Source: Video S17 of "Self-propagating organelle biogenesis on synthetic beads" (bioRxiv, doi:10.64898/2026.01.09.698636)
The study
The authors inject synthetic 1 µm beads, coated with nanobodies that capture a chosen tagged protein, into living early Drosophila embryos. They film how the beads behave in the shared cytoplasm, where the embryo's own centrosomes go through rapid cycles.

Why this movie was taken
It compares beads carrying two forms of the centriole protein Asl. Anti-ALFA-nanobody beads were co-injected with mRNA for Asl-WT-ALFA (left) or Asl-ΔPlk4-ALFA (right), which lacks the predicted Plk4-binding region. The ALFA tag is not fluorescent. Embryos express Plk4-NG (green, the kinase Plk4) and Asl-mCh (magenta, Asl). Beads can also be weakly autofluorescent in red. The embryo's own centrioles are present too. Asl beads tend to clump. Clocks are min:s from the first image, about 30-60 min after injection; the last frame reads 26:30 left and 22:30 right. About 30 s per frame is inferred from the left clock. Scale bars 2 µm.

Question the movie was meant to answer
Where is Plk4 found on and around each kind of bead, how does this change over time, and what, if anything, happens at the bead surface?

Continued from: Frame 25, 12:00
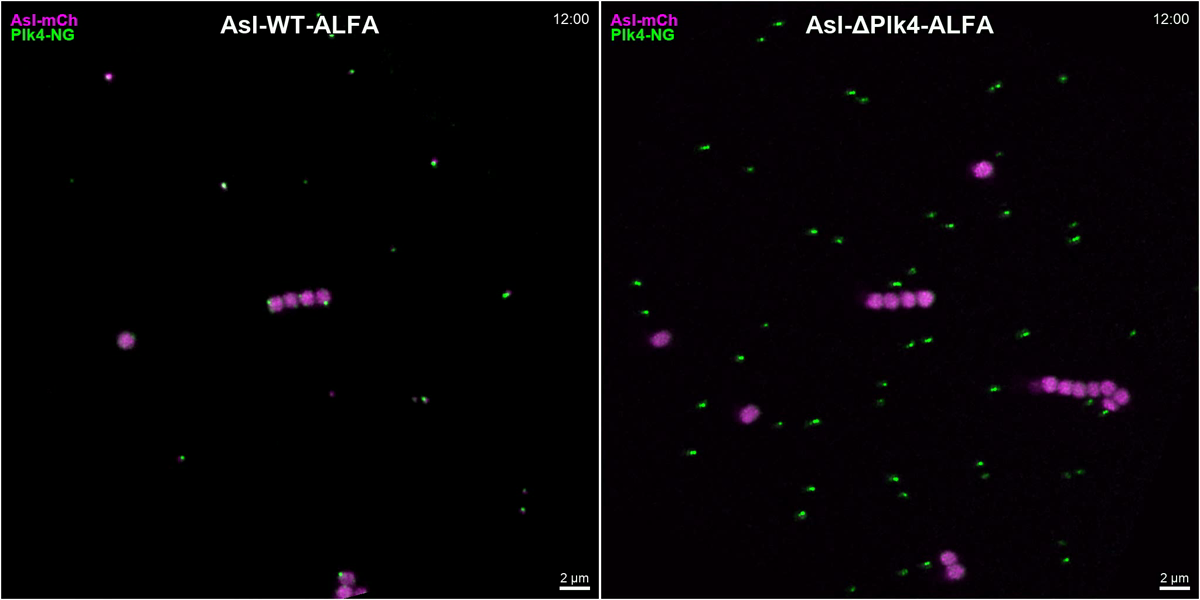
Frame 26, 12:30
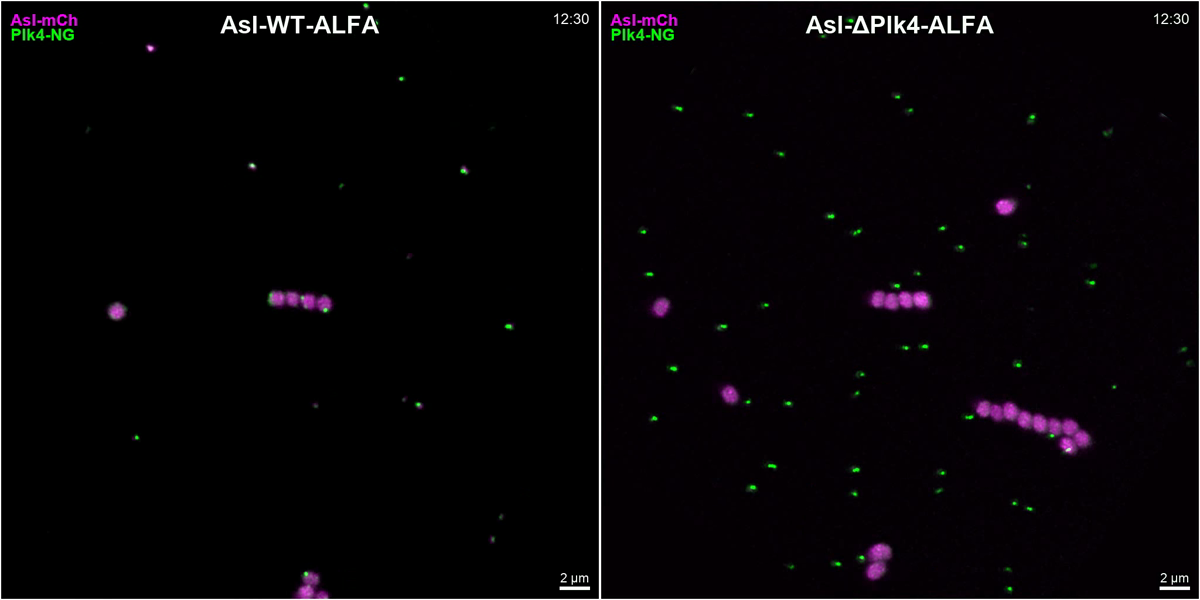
Centriole pairs in the ΔPlk4 embryo keep moving apart while holding Plk4. Most pairs near the two chains widen slightly again, and several now exceed one bead diameter, so the separation is gradual and shared, as expected for disengaged centrioles pushed or pulled apart by the cytoskeleton. Several members show one bright Plk4 spot with a faint haze around or beside it. This could reflect Plk4 concentrating at a single site on each centriole, but the dots are too small here to exclude blur.

More of the oblique ΔPlk4 chain has come into focus, and its newly visible beads are bare too. The bright spot over its end bead was just outside that bead 30 seconds ago and has a partner beneath the chain, so it is probably one of a centriole pair rather than bead-recruited Plk4.

The wild-type Asl chain retains Plk4 foci at both ends and near a junction. The Asl dot that separated from its end bead at about 10:00 now begins to carry Plk4, so it can recruit the kinase away from the bead, as a centriole or a centriole-like particle would. The lone bead shows a faint, patchy Plk4 edge, too weak to call reloading.

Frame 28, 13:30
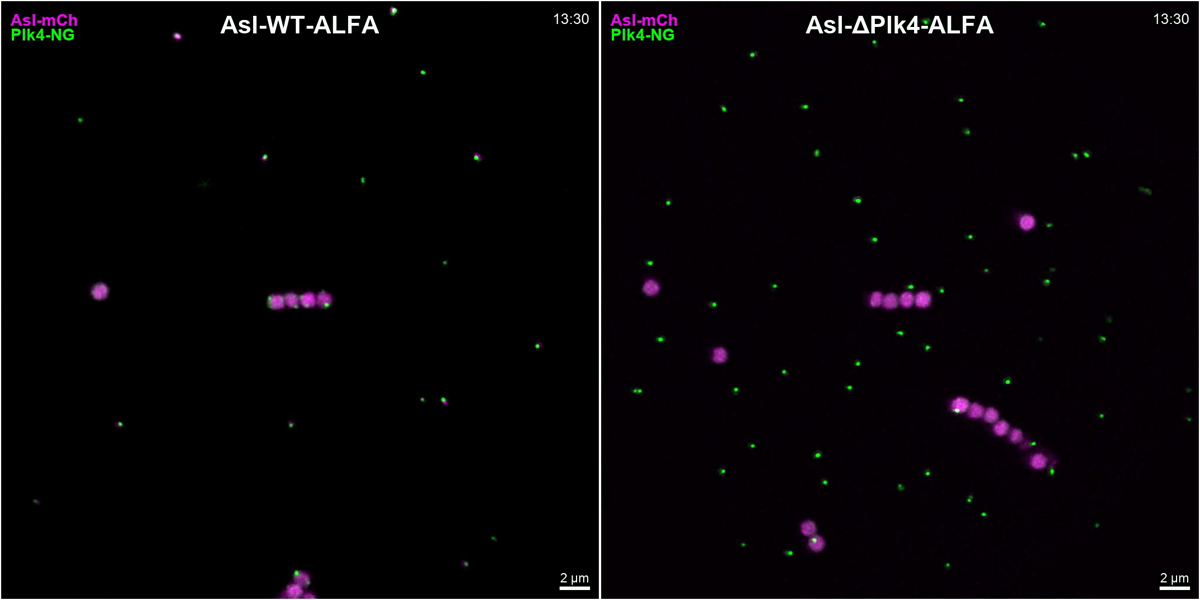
Separated centriole pairs keep moving apart in the ΔPlk4 embryo. Pairs below and beside the four-bead chain now span about one and a half to nearly two bead diameters. Because their orientations differ, cytoplasmic drift alone is unlikely to widen so many at once; cytoskeletal forces probably contribute.

The ΔPlk4 surface still recruits no visible Plk4. The spot over the end of the oblique chain has moved clear of that bead and away from its partner, supporting its identity as a centriole and leaving a bare bead. A free dot from the chain's other end now touches or overlies that end bead, and another overlies a bead of the lower pair. Neither has a surrounding rim, so they are probably also centrioles.

The wild-type embryo's centrioles separate in the same way. The pair that came from one elongated Asl dot has widened from about 0.5 µm at 10:30 to 1.4 µm, and its fainter member has now gained Plk4 as well. The Asl dot that left the chain's end bead also keeps its Plk4. The wild-type chain retains several small Plk4 foci along its lower edge and ends, while the lone bead still shows little.

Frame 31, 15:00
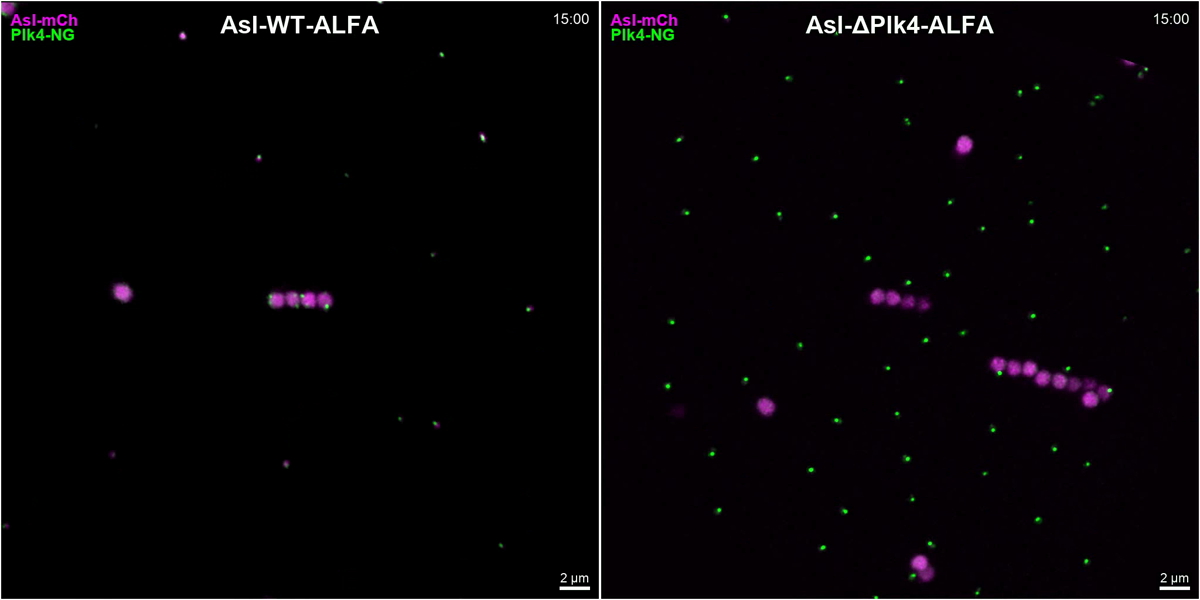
Plk4 is beginning a second decline at the wild-type embryo's centrioles. Several free dots dim from about 14:30, and by 15:00 a few are mainly Asl-mCh. Asl's persistence favours Plk4 loss over defocus, although some other dots do fade in both. Coming roughly ten minutes after the first loss, this would fit another turn of the cell cycle. The wild-type chain still holds foci at both ends and near a junction, so the beads may again lag the centrioles; the lone bead remains largely bare.

In the ΔPlk4 embryo, centrioles stay bright with Plk4, suggesting an earlier cycle phase. Trackable pairs near the chains reach about two to nearly three bead diameters apart, some still widening and one slowing. The spots that overlay the oblique chain's end bead and the lower pair come clear, supporting their identity as centrioles. More beads of the oblique chain are now in view, without Plk4 rims.

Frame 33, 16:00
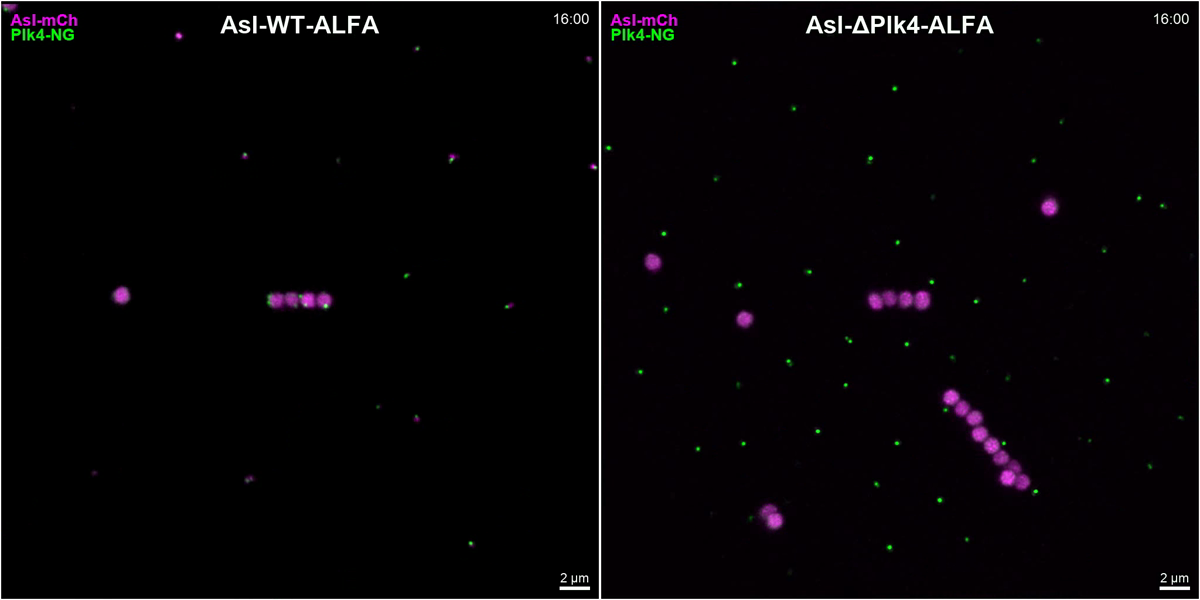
Plk4 keeps falling at the wild-type embryo's centrioles, unevenly, while the wild-type Asl surface still holds its Plk4. The median Plk4 of the free dots relative to Asl has roughly halved since 15:00. One bright dot above the four-bead chain is now mainly Asl with a small Plk4 spot beside it, and another below the chain also becomes mostly Asl. But a dot that was nearly pure Asl has gained some Plk4, and a faint one nearer the chain is brighter in Plk4. Slight asynchrony or focus could explain these exceptions. The chain retains its end and junction foci at undiminished strength, which supports the beads lagging the centrioles, and the lone bead remains largely bare.

The ΔPlk4 surface still recruits no visible Plk4. The oblique chain has swung steeply, showing about nine beads, all without Plk4 rims. Three dots keep it company through the swing, but their gaps to the beads vary, so they are probably centrioles carried by the same flow. Several other dots dim here, but their faint Asl dims with the Plk4, which favours defocus over Plk4 loss.

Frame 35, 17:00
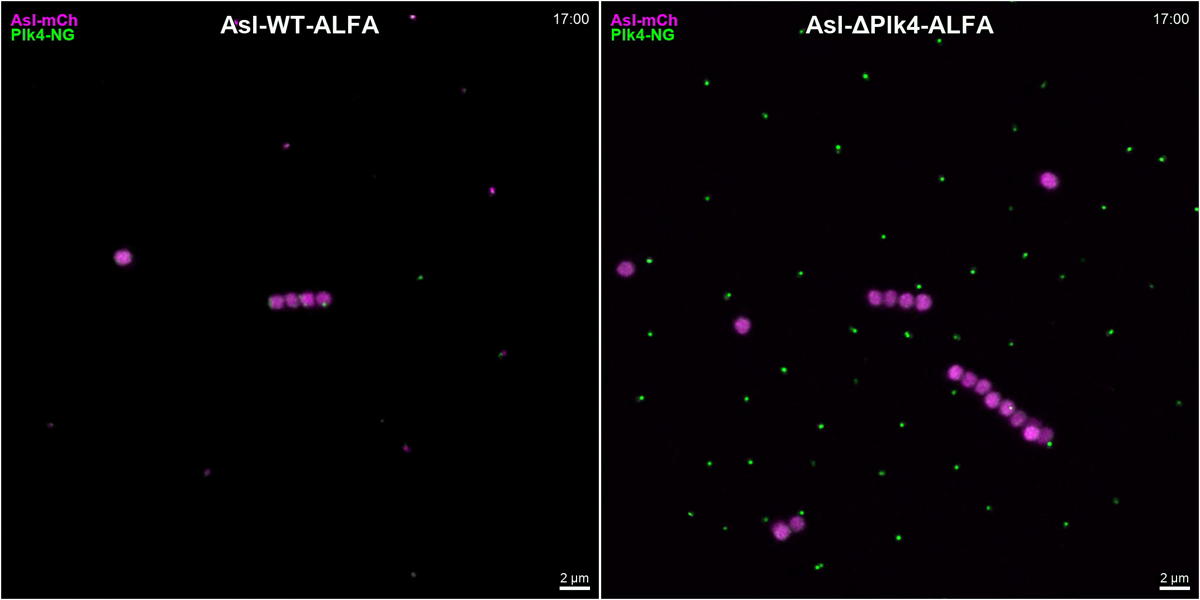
Plk4 is now clearly falling in the wild-type embryo for a second time, at centrioles and on the Asl beads. Most free dots are mainly Asl-mCh by 17:00, with only a few still showing appreciable Plk4. The four-bead chain still has bright junction and end foci at 16:30, then dims within 30 seconds to weak remnants at its two ends. A loss, partial reloading and second loss on the same beads makes cell-cycle control of Plk4 on an Asl surface more likely than bleaching, with the beads again slightly behind many centrioles.

Centrioles in the ΔPlk4 embryo mostly keep their Plk4. Several dots that had dimmed near the chains brighten again, so that dimming was probably focus rather than Plk4 loss. One dot beside the oblique chain now overlies a bead as the chain swings, and another stays close to the four-bead chain's end. Neither bead gains a rim, so both dots are probably still centrioles.

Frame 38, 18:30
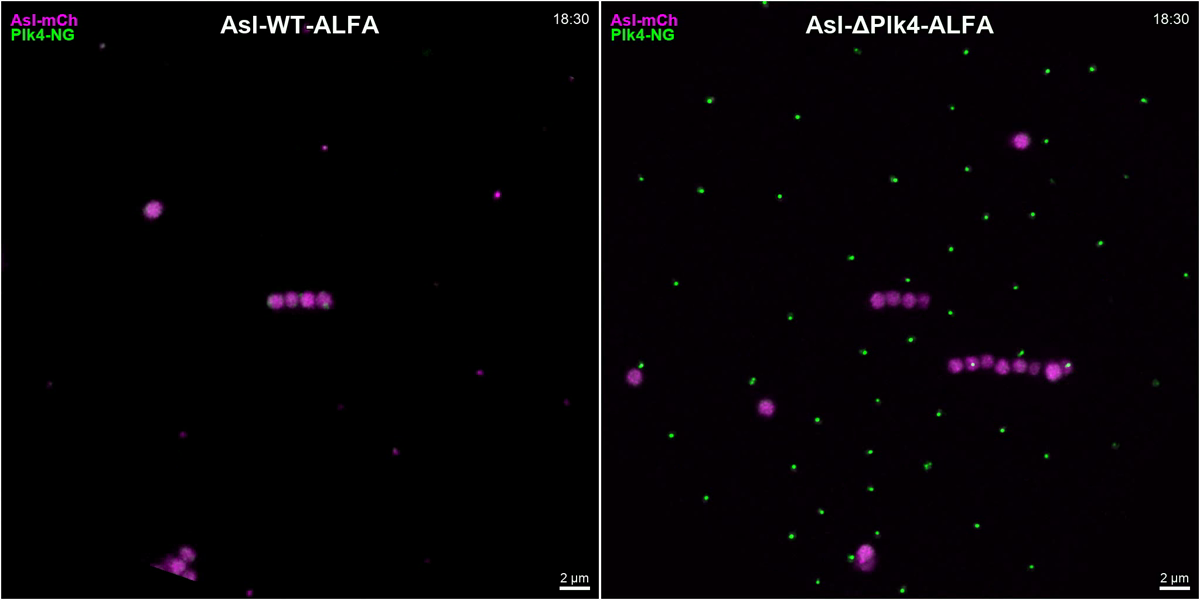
Plk4 has stayed low on both the centrioles and the wild-type Asl beads, so the second loss has settled into a trough. The few free dots that still showed appreciable Plk4 at 17:00 fade or leave focus, and by 18:30 most visible ones are mainly Asl-mCh. The four-bead chain keeps only weak Plk4 edges, mostly at its ends, and the lone bead and the lower cluster, now back in view, carry no clear foci. In the last cycle Plk4 recovered from a similar low, so this is probably a phase of reduced binding or Plk4 abundance rather than permanent failure of the Asl coat.

In the ΔPlk4 embryo, centrioles remain loaded with Plk4, yet the beads stay bare. The dot overlying the oblique chain's fifth bead slides to its edge and then clear of it, while one from beneath the chain comes to overlie the second bead, so both are probably centrioles. A few dots look double or elongated, too few to show a new round of disengagement.

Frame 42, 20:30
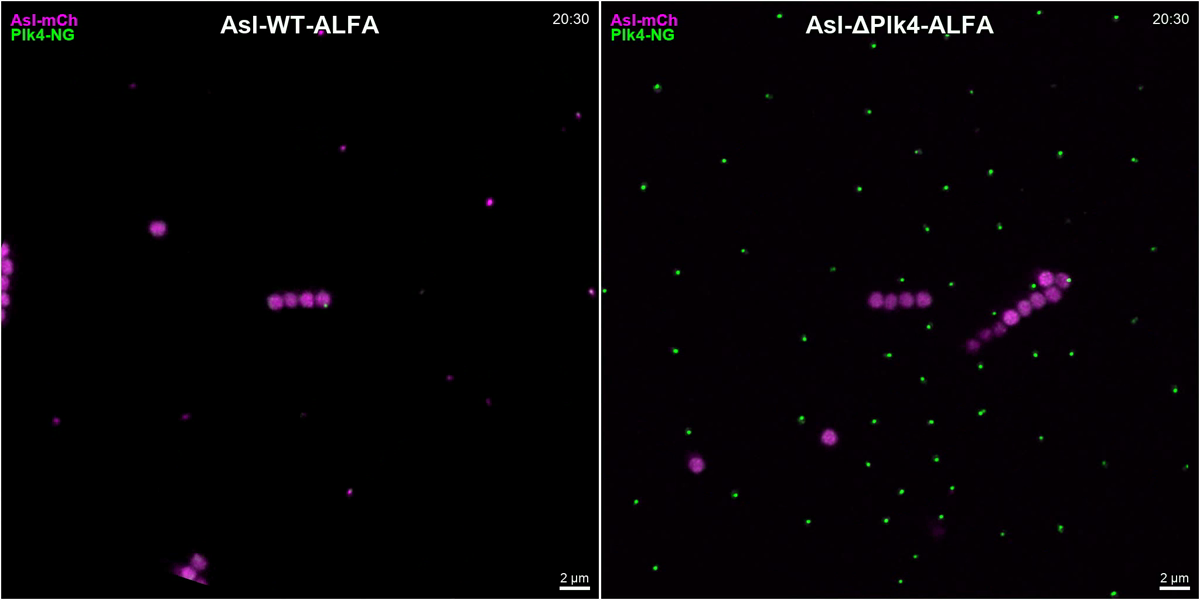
Plk4 remains in its second trough in the wild-type embryo, now about three and a half minutes long, much like the first. The visible free dots stay mainly Asl-mCh, with at most traces of Plk4. The weak edges left on the four-bead chain fade further, but from 19:30 a small Plk4 focus persists beneath one end bead. It could be a residual patch, the first site of reloading or a passing centriole. The lone bead and another cluster drifting into view have no clear foci, so general recovery has not begun.

In the ΔPlk4 embryo, centrioles keep compact Plk4 spots and show no new wave of doublets, and the beads stay bare. The dot overlying the oblique chain's second bead slides to its edge and then clear, as expected for a centriole. Another stays at the chain's far-end bead throughout its swing, so it may be a centriole stuck there or a small surface focus; no rim spreads from it. A dot touching the lower pair stays sharp as those beads leave focus, so it is probably separate.

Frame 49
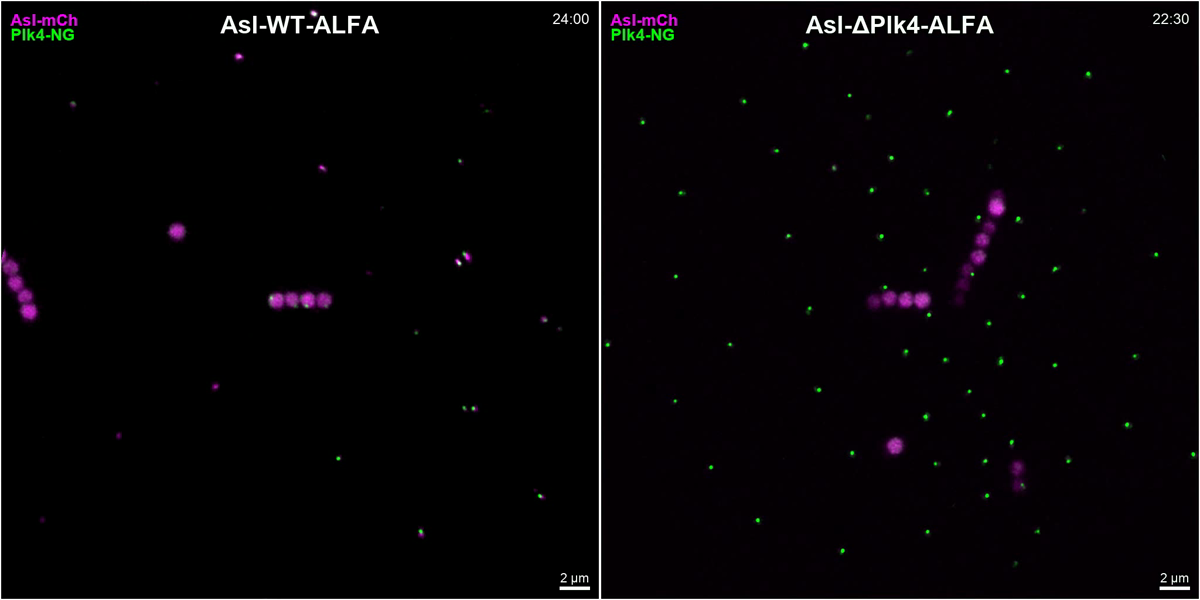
Plk4 is loading for a third time in the wild-type embryo, and another Asl particle leaves the same end bead of the chain. The particle stands out from that bead at 21:30, stays against it until about 22:30, is clear by 23:00, and lies about 3 µm from its centre by 24:00, still without Plk4. As at 10:00, it departs while Plk4 is low on the chain. A bead-made particle fits better than a chance encounter, since this happens twice at one bead, but a centriole stuck there and released is not excluded. A few free dots show Plk4 from about 21:30-22:00, and the chain regains clear foci at 23:30-24:00, at one end and along its lower edge. The bead trough, about 6.5 minutes, outlasts the first (about 4.5), which fits the known lengthening of successive syncytial cycles. The lone bead and newly visible chain have no clear foci. One bright Asl dot elongates from about 21:00, resolves into two by 23:00 and carries Plk4 by 24:00, suggesting disengagement as reloading begins.

The ΔPlk4 recording stops at 22:30, so its later stillness is not biology. Until then its centrioles keep Plk4 and the beads show no rim. The far-end dot on the oblique chain is gone from that bead by 21:00, making a surface focus unlikely.

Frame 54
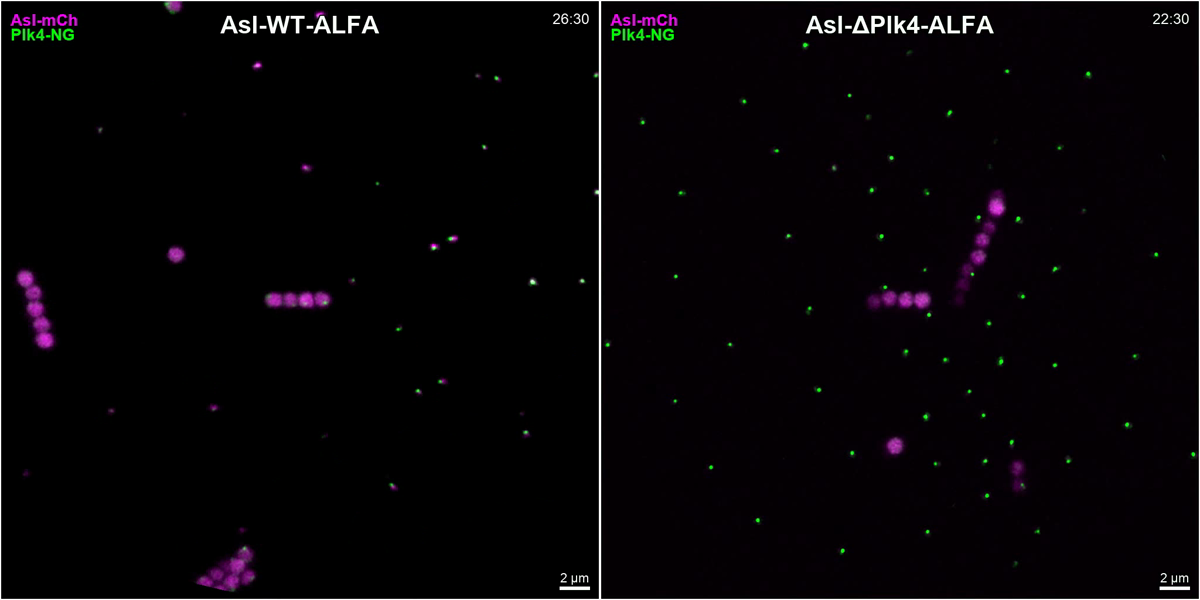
The wild-type embryo's centrioles are now moving apart as they reload Plk4, as they did after the first trough. The pair resolved from the elongated Asl dot widens from about half to more than one bead diameter, which supports disengagement. Two other pairs widen as well, one to nearly two bead diameters and one to over three, with Plk4 on both members. Several dots nearer the beads stay mainly Asl-mCh, so loading is uneven.

The Asl particle that left the chain's end bead gains Plk4 from about 25:00 and carries a clear spot by 26:30, repeating the earlier sequence. A similar Asl dot, still without Plk4, lies close to the outer bead of a cluster drifting into view at 24:30 and is farther off by 26:30. Bead-generated, Plk4-recruiting particles are the likeliest reading, although this movie does not show that they contain a centriole. The four-bead chain keeps Plk4 foci at its ends and lower edge, weaker in the last frame, and the cluster also carries Plk4 on an outer bead. The lone bead and five-bead chain remain without clear foci, perhaps because their Asl coating differs. Cyclic, patchy recruitment therefore appears to need Asl's Plk4-binding region, but kinase activity and daughter assembly are not reported. The ΔPlk4 recording remains stopped.

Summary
In the shared cytoplasm of the early Drosophila embryo, centrioles gain and lose the kinase Plk4 each cycle, and beads coated with wild-type Asl partly follow. At 00:00-03:00 these beads hold Plk4 in stable patches on rims and junctions. Centrioles lose Plk4 from about 04:30 while keeping Asl, and the four-bead chain dims by 06:00. Both reload, the chain clearly by 11:30, then lose Plk4 again at about 15:00-17:00. A third loading begins at about 21:30 on centrioles and 23:30 on the chain. As each trough ends, a small Asl-positive particle leaves an end bead (09:30-10:00, 21:30-23:00), moves away and then gains Plk4. Loss with recovery argues against bleaching and suggests cell-cycle control, though no cycle marker is shown.

In the ΔPlk4 embryo, centriolar Plk4 falls gradually to a minimum at about 06:30 and is recovering by 07:30. By 09:00 many dots are doublets with Plk4 on both members. These move two to nearly three bead diameters apart by 15:00, probably as disengaged centriole pairs. The beads there stay bare until that recording stops at 22:30.

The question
The movie answers largely. Location is clear: wild-type Asl beads hold Plk4 in discrete surface foci (00:00, 03:00), whereas ΔPlk4 beads show no Plk4 rim, even beside Plk4-bright centrioles (12:00, 16:00, 22:30). Capture therefore appears to need Asl's Plk4-binding region, assuming both coats are equally dense, which the non-fluorescent tag cannot show. Change over time is fairly clear on the wild-type chain: present at 03:00, low at 06:00, regained at 11:30-16:00, low at 17:00 and regained at 24:00. At the surface, Asl particles appear to come off wild-type beads and become able to recruit Plk4, while none was seen leaving the four-bead ΔPlk4 chain during its reloading. They are probably bead-generated, but neither kinase activity nor daughter assembly is reported.

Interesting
1. Two Asl particles leave the same end bead when its Plk4 is low, and each gains Plk4 two to three minutes after separating. This resembles a daughter disengaging and then maturing into a mother. Confidence is moderate, since a centriole that stuck and was released could look alike. Labelled Sas-6 or Ana2 and faster imaging through depth would test this.

2. The wild-type chain lags the centrioles by about a minute in losing Plk4 (05:00-06:00, 16:00-17:00) and by one to two minutes in regaining it. Phosphorylation of Asl is proposed to release Plk4 and mitosis to reset it [PMC7327525]; a large Asl coat may take longer. Foci return mainly to ends and junctions, and the lone bead never clearly reloads, so local clustering or uneven Asl may matter. Confidence is moderate for the lag, low for its cause. Photobleaching recovery with a cycle marker and a fluorescent Asl coat would help.

3. Centrioles in the ΔPlk4 embryo are denser, show little Asl-mCh, and stay Plk4-loaded from 09:00 to 22:30, while the wild-type embryo goes through another trough. The first embryo may be in a later, longer cycle; alternatively, unlabelled mutant Asl may displace Asl-mCh or alter Plk4 release. Confidence is low with one embryo each. Stage-matched embryos with a nuclear marker and measured mRNA doses would test this.

